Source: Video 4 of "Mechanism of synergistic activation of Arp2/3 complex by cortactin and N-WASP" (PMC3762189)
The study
The authors use purified proteins, with no cells, to study how two kinds of activator, N-WASP (through its VCA region) and cortactin, act together on Arp2/3 complex, which starts new (daughter) actin filaments from the sides of existing (mother) filaments. They combine bulk polymerization assays, single-molecule TIRF microscopy and mathematical modelling.

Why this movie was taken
It follows labelled cortactin while filaments are growing and branching. The reaction contains 1 µM actin (33% labelled with Oregon Green; green), 5 nM bovine Arp2/3 complex, 50 nM unlabelled VCA and 2 nM Alexa568-labelled mouse cortactin (red; spots are single molecules). Filaments are tethered to the coverslip through biotinylated myosin. Single two-colour panel; red and green are recorded in alternation, 8 red images per green one, at a stated 5 frames per second (red) and 2.6 (green). No clock or scale bar is visible in the two frames supplied; the total real duration is not stated.

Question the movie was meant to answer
Where in an actively branching actin network do single cortactin molecules bind, and how long do they stay there?

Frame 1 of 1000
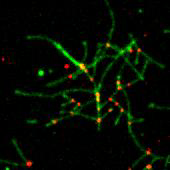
Actin polymerises here from purified parts, and Arp2/3 complex turns single filaments into a branched network. VCA, the active region of N-WASP, delivers actin monomers to Arp2/3 complex and helps switch it on. The complex then binds the side of a mother filament and nucleates a daughter, which elongates from its free barbed end while Arp2/3 complex holds its pointed end at the junction. From other work, cortactin binds both Arp2/3 complex and filamentous actin, activates only weakly by itself, and stabilises branches. VCA and Arp2/3 complex are unlabelled, so the movie can show only where cortactin binds and how long it stays.

Branching is already well under way: short daughters project from longer filaments, and the network is dense in the centre. Cortactin is concentrated on this network, with many spots at or near apparent junctions, while long unbranched stretches carry little. Several spots line up along one central filament, probably marking closely spaced branches. The brightest actin stretch is probably overlapping or bundled filaments, so some apparent junctions may be crossings. A few cortactin spots lie away from any visible filament, probably stuck to the glass. At only 2 nM cortactin, this occupancy suggests preferential, fairly stable junction binding, but one frame cannot give residence times.

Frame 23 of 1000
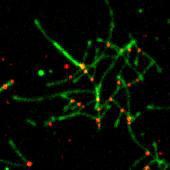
Over these few seconds, branched filaments mainly flex and swing about their tethers, while most junction-bound cortactin stays put. The free end of the long upper-left filament swings upward at nearly constant length, beyond a brighter stretch that stays still, probably because it is tethered or stiffened by bundling. At 1 µM actin, known elongation rates would add little length in this time.

Cortactin persists at the brightest crossing and at the isolated lower-left junction, where the filament arm pivots about its spot, consistent with stable binding. Turnover also shows: the uppermost spot on the central filament and one on the branch to its right disappear, by dissociation or bleaching, while a new spot binds near the central filament's lower end. A cortactin-bearing filament also enters from the left. The off-filament spot never moves, supporting attachment to glass. Because actin is imaged less often than cortactin, small mismatches between them are not evidence of unbinding.

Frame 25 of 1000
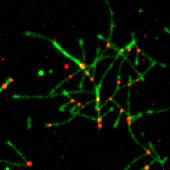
Thermal bending dominates this very short interval: free filament arms swing, while nearly all cortactin on the network stays bound where it was. The long upper-left filament's end drops back beyond its bright, immobile stretch, reversing its earlier upward swing, as expected for fluctuation about a tether rather than directed growth. Below the bright crossing, two arms also swing downward without clear lengthening, and a short, isolated filament to the left turns upright, probably around a single myosin attachment.

Two cortactin spots that sat slightly off filaments, one on the left arm below the crossing and one near the tip of the bowed lower filament, now coincide with actin. They were probably bound all along, and the fresh actin image has caught up with filament motion. Because actin is sampled sparsely, its apparent jump probably spans more time than the cortactin change. Spots in the central cluster persist at their junctions, but this interval is too brief to estimate residence times.

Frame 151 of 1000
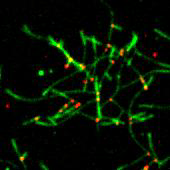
The network is now visibly growing: Arp2/3 complex adds daughters, and their free ends elongate. The fans at lower left and on the right-hand filament lengthen, with tips brighter than the mothers, probably because fresh actin joins while older segments bleach.

Cortactin now accumulates on the bright upper-left stretch, where short side projections suggest nascent branches. Two branches show cortactin joining late. On the top filament, a short daughter is visible about 30 cortactin images before its spot arrives and stays. On the isolated lower-left filament, a new daughter buds from mid-filament around frame 90 with no spot, and cortactin reaches its base only near the end. The original spot there had been carried to the field edge as the filament swung. An unlabelled activator such as VCA may have started both branches, although the image cannot resolve the first nucleation step.

Residence times clearly vary. Cortactin stays at the bright crossing and at the main central sites, but the lowest central spot leaves early. On the filament between the centre and the upper-right cluster, a new daughter gains a spot and then loses it while remaining attached, so the branch survives cortactin dissociation or dye bleaching.

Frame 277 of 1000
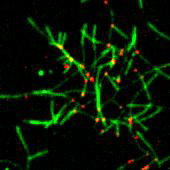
Daughter filaments keep elongating from established junctions, and the network no longer needs the cortactin that was seen there. The isolated lower-left branch shows this best: its cortactin spot vanishes early, by dissociation or bleaching, yet the short daughter stays attached and grows several-fold. The right-hand branch also loses its lower spot and persists. Arp2/3 complex probably holds these junctions, although unseen unlabelled activator cannot be excluded.

On the bright upper-left stretch, the side projections have grown into a fan, confirming them as branches. Cortactin stays near the fan's base and at the bright spot below while the tips extend away, favouring junctions over growing barbed ends. A few spots now sit at filament tips, too newly arrived to interpret.

The central filament lengthens and its upper end swings across to the right. Its two middle spots are lost early and a lower one appears later, so occupancy there turns over. The top junction's spot, earlier called lasting, also disappears and returns, suggesting rebinding.

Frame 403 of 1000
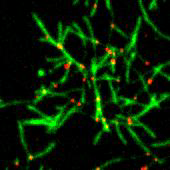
Autocatalytic branching is probably densifying the network: elongating daughters give Arp2/3 complex more mother filament to branch from. The bright upper-left stretch carries longer side arms, the lower-left fan thickens, and the horizontal left filament develops a star of short filaments around a cortactin spot, probably a cluster of new junctions.

Cortactin also re-occupies an old site. The isolated lower-left junction stays bare at first while its daughter grows, then gains a spot that is still there at the end. A fresh molecule has probably bound a junction made long before, so cortactin can recognise existing branches and need not be present throughout their life.

Residence remains mixed. Spots persist at the right-hand hub and at the bright crossing itself, new ones line the central filament, and several just below the crossing leave. The large spot beside the upper-left stretch also persists, but it has sat unmoved off the filaments since the start, so it is probably on glass and says nothing about binding to branches. The tip spots noted earlier below the centre vanish quickly, and those daughters extend with bare ends, so stable tracking of growing barbed ends looks unlikely.

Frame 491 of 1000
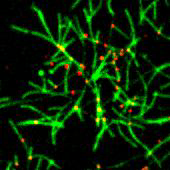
Arp2/3 complex is now building higher-order branches as daughters become mothers. The isolated lower-left daughter elongates and then carries its own short branches, with no cortactin spot at the largest new junction. At its original junction, the cortactin spot soon disappears and later returns, suggesting repeated visits to one surviving branch.

Branches also outlast cortactin on the upper-left filament: a short side daughter loses the spot near its base early, yet stays attached and roughly doubles in length. The very long arm seen there at the end is probably this daughter lying in line with a separate, dimmer filament, because it is far longer than growth at the speed of the other daughters would allow. By contrast, four spots on the central filament stay in place throughout, so cortactin's residence can be long, although unseen exchange between sampled images is possible.

The right-hand hub keeps a large, elongated spot until late, when one end of it vanishes abruptly and a smaller spot remains. At least two neighbouring molecules probably shared that site and one dissociated or bleached. At lower right, a cortactin-occupied site now bears a clear daughter; whether cortactin arrived before Arp2/3 complex nucleated it remains unresolved.

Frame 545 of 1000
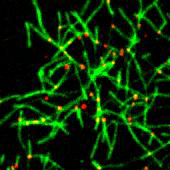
Cortactin is now redistributing among junctions while Arp2/3-made filaments keep lengthening: exchange is quick at some sites and slow at others. All four sites on the central filament stay occupied. The second one from the top dims to a lower level midway, suggesting that several molecules shared it and one or more left or bleached. Below it, daughters lengthen and sweep sideways.

The thick horizontal filament at left gains cortactin stepwise, from one spot to a row of four. Short side filaments suggest closely spaced branches there, but binding along actin bundles could look the same. Right of the central filament, two spots leave early, while a persistent one later brightens abruptly, probably as another molecule arrives. At a junction below that cluster, one spot persists while a close neighbour appears, vanishes and reappears, suggesting repeated short visits.

The column of spots right of the central bundle thins out late. The large new spot left of the central filament is too recent to interpret.

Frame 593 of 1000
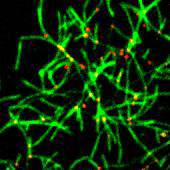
Cortactin is emptying some established junctions while the Arp2/3-made branches there hold. The second site on the central filament, which had already dimmed, goes dark early and stays dark, consistent with stepwise loss of several molecules by dissociation or bleaching. Its daughters remain attached. The other three sites there stay occupied, as does the bright spot to their right, so long residence remains common too.

The row of four on the thick left filament quickly shrinks to about two while the filament stays intact, so much of that stepwise accumulation was short-lived. At lower left, a junction loses its spot and later regains one. The upper spot of the close pair right of the central filament also vanishes and reappears, strengthening the case for repeat visits.

Cortactin gathers along the upper-left filament near the crossing, probably on closely spaced junctions. The large spot left of the central filament dims within a few images, but a weaker spot then holds exactly the same place to the end, with no clear filament beneath it, so it was probably stuck to the glass.

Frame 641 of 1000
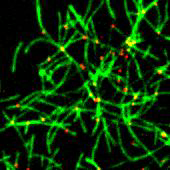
Cortactin is leaving some branch-rich filaments and collecting at others, while the Arp2/3-built network still extends. The row on the upper-left filament quickly shrinks to one or two spots at its fan's base, so much of the gathering noted earlier was short-lived, yet the side branches remain. At a second hub, toward the upper right, cortactin gathers into a bright cluster that is still there at the end, amid dense short filaments that suggest many nearby junctions, although bundled actin is also possible.

On the central filament, the uppermost site goes dark early and regains a spot only at the end. The site below it never empties and gains a close neighbour from midway, so long residence and new arrival occur side by side. One of the lowest pair holds until the final moment, then vanishes without loss of the daughters.

The glass-bound spot beside the upper-left stretch, lit since the first frame, drops to almost nothing in one step at the start. Dye can therefore survive for hundreds of images, so most brief visits probably end by dissociation. Near the left edge, the sharp corner of a filament arm repeatedly opens and closes. It was probably two touching filaments or a broken one, not an intact bend.

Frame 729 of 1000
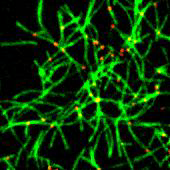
Cortactin now shows both of its behaviours side by side at the centre: the bright site low on the central filament stays occupied throughout, while a neighbouring spot comes, goes and shifts around it, probably brief visits or a molecule on a swinging daughter. On the branch to its left, a second spot settles along the daughter and stays, consistent with a further junction. The lowest central site loses its cortactin near the end, by dissociation or bleaching, yet its filaments remain.

The bright cluster at the upper-right hub breaks down to a few weaker spots among intact filaments, so that gathering was temporary. On the thick left filament, a junction farther along gains a spot, then the leftmost one goes dark.

Near the upper-left crossing, a new lasting spot joins the old one. The filament arm there now lies clearly apart from its neighbour, supporting two touching filaments rather than a bend. Cortactin spots near tips below the centre are again brief, arguing against barbed-end tracking.

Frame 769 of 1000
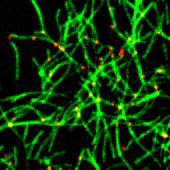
Cortactin keeps sampling branch points that Arp2/3 complex made earlier, staying at some and visiting others only briefly. A bare junction right of the central filament gains a spot midway and holds it, as does the fork on the upper-left filament, so cortactin again arrives after these branches have formed.

On the thick left filament, one spot stays throughout, the site to its left empties about midway, and the junction to its right goes dark early and is reoccupied close by, consistent with rebinding at a neighbouring site. A spot on a daughter beneath appears, lingers and leaves without the daughter being lost. The pair on the branch left of the central filament never empties; its upper site brightens and then dims, probably a short-lived extra molecule.

Filament arms swing widely, and the isolated left filament turns upright. At the reoccupied junction, one daughter swings up at the end and seems to vanish, but a thin, straight continuation of its mother appears in its place. It has probably swung into line with the thick filament rather than debranched, and cortactin stays at its base.

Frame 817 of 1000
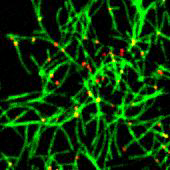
Long-occupied sites now give up their cortactin, each at its own time. The junction on the top filament, held without a break since about frame 351, goes dark in one step early on. At the bright crossing below the upper-left fan, occupied since the movie began, a second spot joins beside the original, which then leaves late. The newer spot just right of the low central site lasts only about 40 images in all before it too goes, by dissociation or bleaching, while filaments still meet there. The bright low central site and the pair to its left remain occupied, so departures are not synchronised.

New molecules also arrive and stay. On the top-left filament, cortactin settles partway along at about frame 785, and by the end a second arm diverges near it, which could be a daughter or a touching filament. Another spot joins the upper end of the isolated left filament and pivots with it, supporting true filament binding.

The filament descending from the upper-right hub loses continuity early, and an arm near its former lower part swings toward the centre. It broke, detached, or was two overlapping filaments; the hub keeps cortactin. Spots gathering between the crossing and the central filament lie along the line of the old, bleached mother, so they may be bound to actin too dim to see.

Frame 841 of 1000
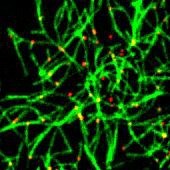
Cortactin is re-entering branch points whose daughters already exist while holding on at others. The bright low central site stays occupied throughout, yet just below it the bare fork gains a spot about midway and keeps it. On the thick left filament, the base of an established downward daughter is also occupied from about then. At the lower site of the pair left of the central filament, cortactin first dims, probably through loss or bleaching of one of several molecules. A neighbour then appears late where the descending filament begins, consistent with binding at an adjacent site.

The isolated left filament loses its bright upper spot while staying in place, so that cortactin was not its anchor. Below the centre, long daughters swing together into thicker bands, probably by overlap or loose bundling rather than rapid growth.

The second arm on the top-left filament now lies alongside its partner, weakening my suggestion of a new daughter there. New spots without visible actin are probably on the glass.

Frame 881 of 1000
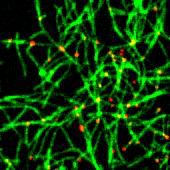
Cortactin keeps exchanging within a network whose branches largely hold. The bright crossing below the upper-left fan, occupied since the first frame by one molecule or another, finally empties early, in one step, while its filament persists. The bright low central site, the bare fork it re-entered below and the upper-right hub stay occupied throughout. At the cluster left of centre, the late neighbour on the descending filament soon leaves, then another spot visits the upper right, leaves and returns, suggesting successive visits to adjacent sites.

On the curved fan at left, one spot disappears midway and the other at the end, yet the filaments persist. The leftmost spot on the thick left filament also goes while its two neighbours stay. Two off-filament spots vanish as well, so bleaching or desorption must contribute to some losses.

The thick bands below the centre and above the upper-right hub separate into thinner arms, supporting reversible overlap or loose bundling. On the top-left filament, a projection now emerges exactly at the long-lived cortactin spot and lengthens steadily to the end, as a growing daughter would. The large spot on the descending filament is too new to interpret.

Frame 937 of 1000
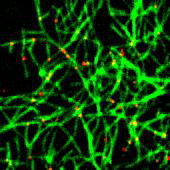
Cortactin now leaves the low central junction, one of its longest-occupied sites, yet the branches there hold. The original spot goes early, a neighbour just below it lasts about 45 images and dims, and then the site is bare. The re-entered fork beneath also empties early, as does a site on the filament above the centre that had held a steady spot since about frame 337. The filaments stay joined at the low central junction and its fork, so junctions survive even after long occupancy ends, by dissociation or bleaching. Left of centre, the pair remains occupied, but the late arrival to its upper right departs. The large spot on the descending filament shrinks before vanishing, consistent with successive loss of several molecules.

On the top-left filament, the projection beside the persistent cortactin spot keeps lengthening at about the speed of the other daughters until it slows near frame 920, so it is almost certainly a branch that became visible after cortactin arrived. Whether cortactin helped Arp2/3 complex nucleate it cannot be judged. At lower right, cortactin gathers beside an already occupied junction and is still there at the end, probably as molecules join adjacent sites. The upper-right hub stays occupied but dims at the end.

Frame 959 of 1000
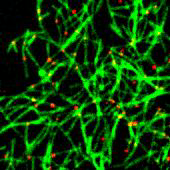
Cortactin again visits junctions that had emptied. The low central junction, bare since its long-lived cortactin left, gains a spot late that dims by the end, supporting rebinding beside surviving branches. To its left, the familiar pair stays occupied while a third spot joins on the upper right, holds for most of the interval and disappears, another shorter visit. One site on the thick left filament, occupied without a visible break since about frame 560, also empties late, with the filament intact.

On the isolated left filament, the tip swings down into an inverted V while cortactin remains at the apex where the side branch meets it. This supports binding at the junction, since the spot does not follow the moving tip.

Below the centre, the thick descending bundle abruptly separates into a thin arm and a thick, blunt-ended piece, probably through loss of overlap, although breakage is possible. A cortactin spot appears there at the split and later leaves. On the top-left filament, a second spot settles above the persistent one, beside a daughter that barely lengthens.

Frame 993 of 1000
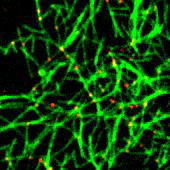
Cortactin keeps rebinding emptied junctions right up to the end of the movie, for very different lengths of time. The low central junction's late spot, which had dimmed, persists throughout, and a second molecule settles just above it early and stays, so this twice-occupied region still offers binding sites. The fork beneath gains a spot for only about eight cortactin images, yet its filaments stay joined. The pair to the left never empties. A neighbour also joins the upper-left crossing about midway and remains.

The lower-right gathering loses one of its two side-by-side spots at the end, by dissociation or bleaching, without visible loss of the branch.

Below the centre, the thick blunt-ended piece thins, re-thickens and thins again as arms swing, favouring reversible overlap over breakage. On the isolated left filament, cortactin stays at the apex, while another segment intermittently appears beyond its tip, probably a filament entering the TIRF field.

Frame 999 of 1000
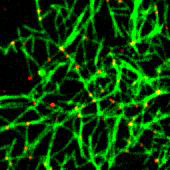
Cortactin is still exchanging as the movie ends, within a network whose branching cannot be reassessed because no fresh actin image falls in this interval. Only cortactin is informative over this brief interval. Long-lived spots remain at the upper-left crossing, along the filament running from it to the centre and at the isolated left apex. Around them, new molecules bind the thick left filament and the daughter beneath it and stay to the end. Others leave from a junction above that filament and from the lower-left fan, by dissociation or bleaching. Several spots, some without clear actin beneath them, last for only one or two images, consistent with brief binding or non-specific contact with the glass. A late spot beyond a faint left filament's end could be on the swinging filament or on the glass.

Across the movie, cortactin is often found at existing junctions, mixing brief visits with stays of hundreds of images, and branches often outlast it. Bleaching makes the longest dwell times lower limits, but a glass-bound spot stayed lit for almost 600 images, so it is an unlikely end for most brief visits. Rebinding can make a site's occupancy look like one long stay.

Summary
VCA delivers actin monomers to Arp2/3 complex, which nucleates daughter filaments on the sides of mothers. Daughters then serve as new mothers, so branching can feed itself. Times are frame numbers. The actin image changes every eighth frame, so each frame appears to be one cortactin image; if the stated 5 per second holds, the movie lasts about 200 s.

At frame 1 a sparse branched network already carried cortactin, mostly at apparent junctions. Until about frame 25, filaments mainly swung on their tethers. By frames 151–277, side projections on the upper-left filament had grown into a fan; by 403–491, daughters carried their own branches. By 641 the network was crowded, and by 881–999 it filled most of the field, with filaments overlapping in thick bands.

Cortactin exchanged throughout. Some visits lasted a few images, while certain sites stayed occupied for hundreds. The low central junction, held from about 355, lost its cortactin near 885–930 and was reoccupied by 959. Many branches survived cortactin loss and kept growing, consistent with Arp2/3 complex holding the junction; no daughter followed closely here was clearly lost.

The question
The movie answers this partly. Location: up to frame 300, cortactin is about 1.7–1.9 times denser per length of filament near apparent junctions than along sides, by a crude automated count. Beyond frame 600 the contrast almost disappears, because junctions can no longer be separated from crossings and bundles. Some side spots are probably real, since the paper's Video 2, which lists no Arp2/3 complex, also shows cortactin along filament sides. Spots at identifiable growing tips were brief, arguing against barbed-end tracking. About a tenth of spots lie off visible actin, some on glass.

Residence is very variable. Among tracked visits of at least about six images, the median was about 20 images, one in ten exceeded 100 and one in twenty exceeded 200; these include some glass spots. The bright crossing was occupied from frame 1 to 847 by at least two molecules in turn. A site above the centre held a steady spot from 337 to 889, one on the thick left filament from about 560 to 953, and one in the pair left of centre from 463 to the end. Such spots show that the dye can survive hundreds of images, so most brief visits probably end by dissociation. No true mean lifetime can be given: bleaching shortens the longest stays, while unseen exchange, several molecules per spot and rebinding lengthen site occupancy.

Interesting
1. Emptied junctions regain cortactin (isolated lower-left junction, 143–157 and again from 353; top junction, 71–169, 231–323 and 351–773; low central junction, by 959). A surviving branch may keep its cortactin site, making protection intermittent. Reoccupation is clear; the same binding site is only probable. Structures show cortactin bridging activated Arp3 and the daughter (PMC11102864), which would leave such a site on any intact junction. Test with two cortactin colours, labelled Arp2/3 complex and varied laser power.

2. Order of arrival differs. The lower-left daughter was visible from about 89, cortactin only from 143. On the top-left filament, cortactin arrived at 785 and stayed; a daughter emerged at that spot around 841 and grew until about 920. Allowing for blur and its growth speed, it probably started near frame 800, close to cortactin's arrival, so cortactin may have taken part in nucleation. That cortactin preceded the visible daughter is clear; that it preceded nucleation is not. Test with three-colour imaging of Arp2/3 complex, VCA and cortactin, using cortactin defective in Arp2/3 binding.

3. Filaments merge into thick bands and separate again (841–881, 959–993), although no crosslinker is listed. Reversible overlap, crowding or shared tethers could cause this; the behaviour is fairly certain, its cause is not. Cortactin at bands might mark hidden junctions or side binding. Test with pre-formed filaments without Arp2/3 complex, with and without cortactin, at varied tether density.

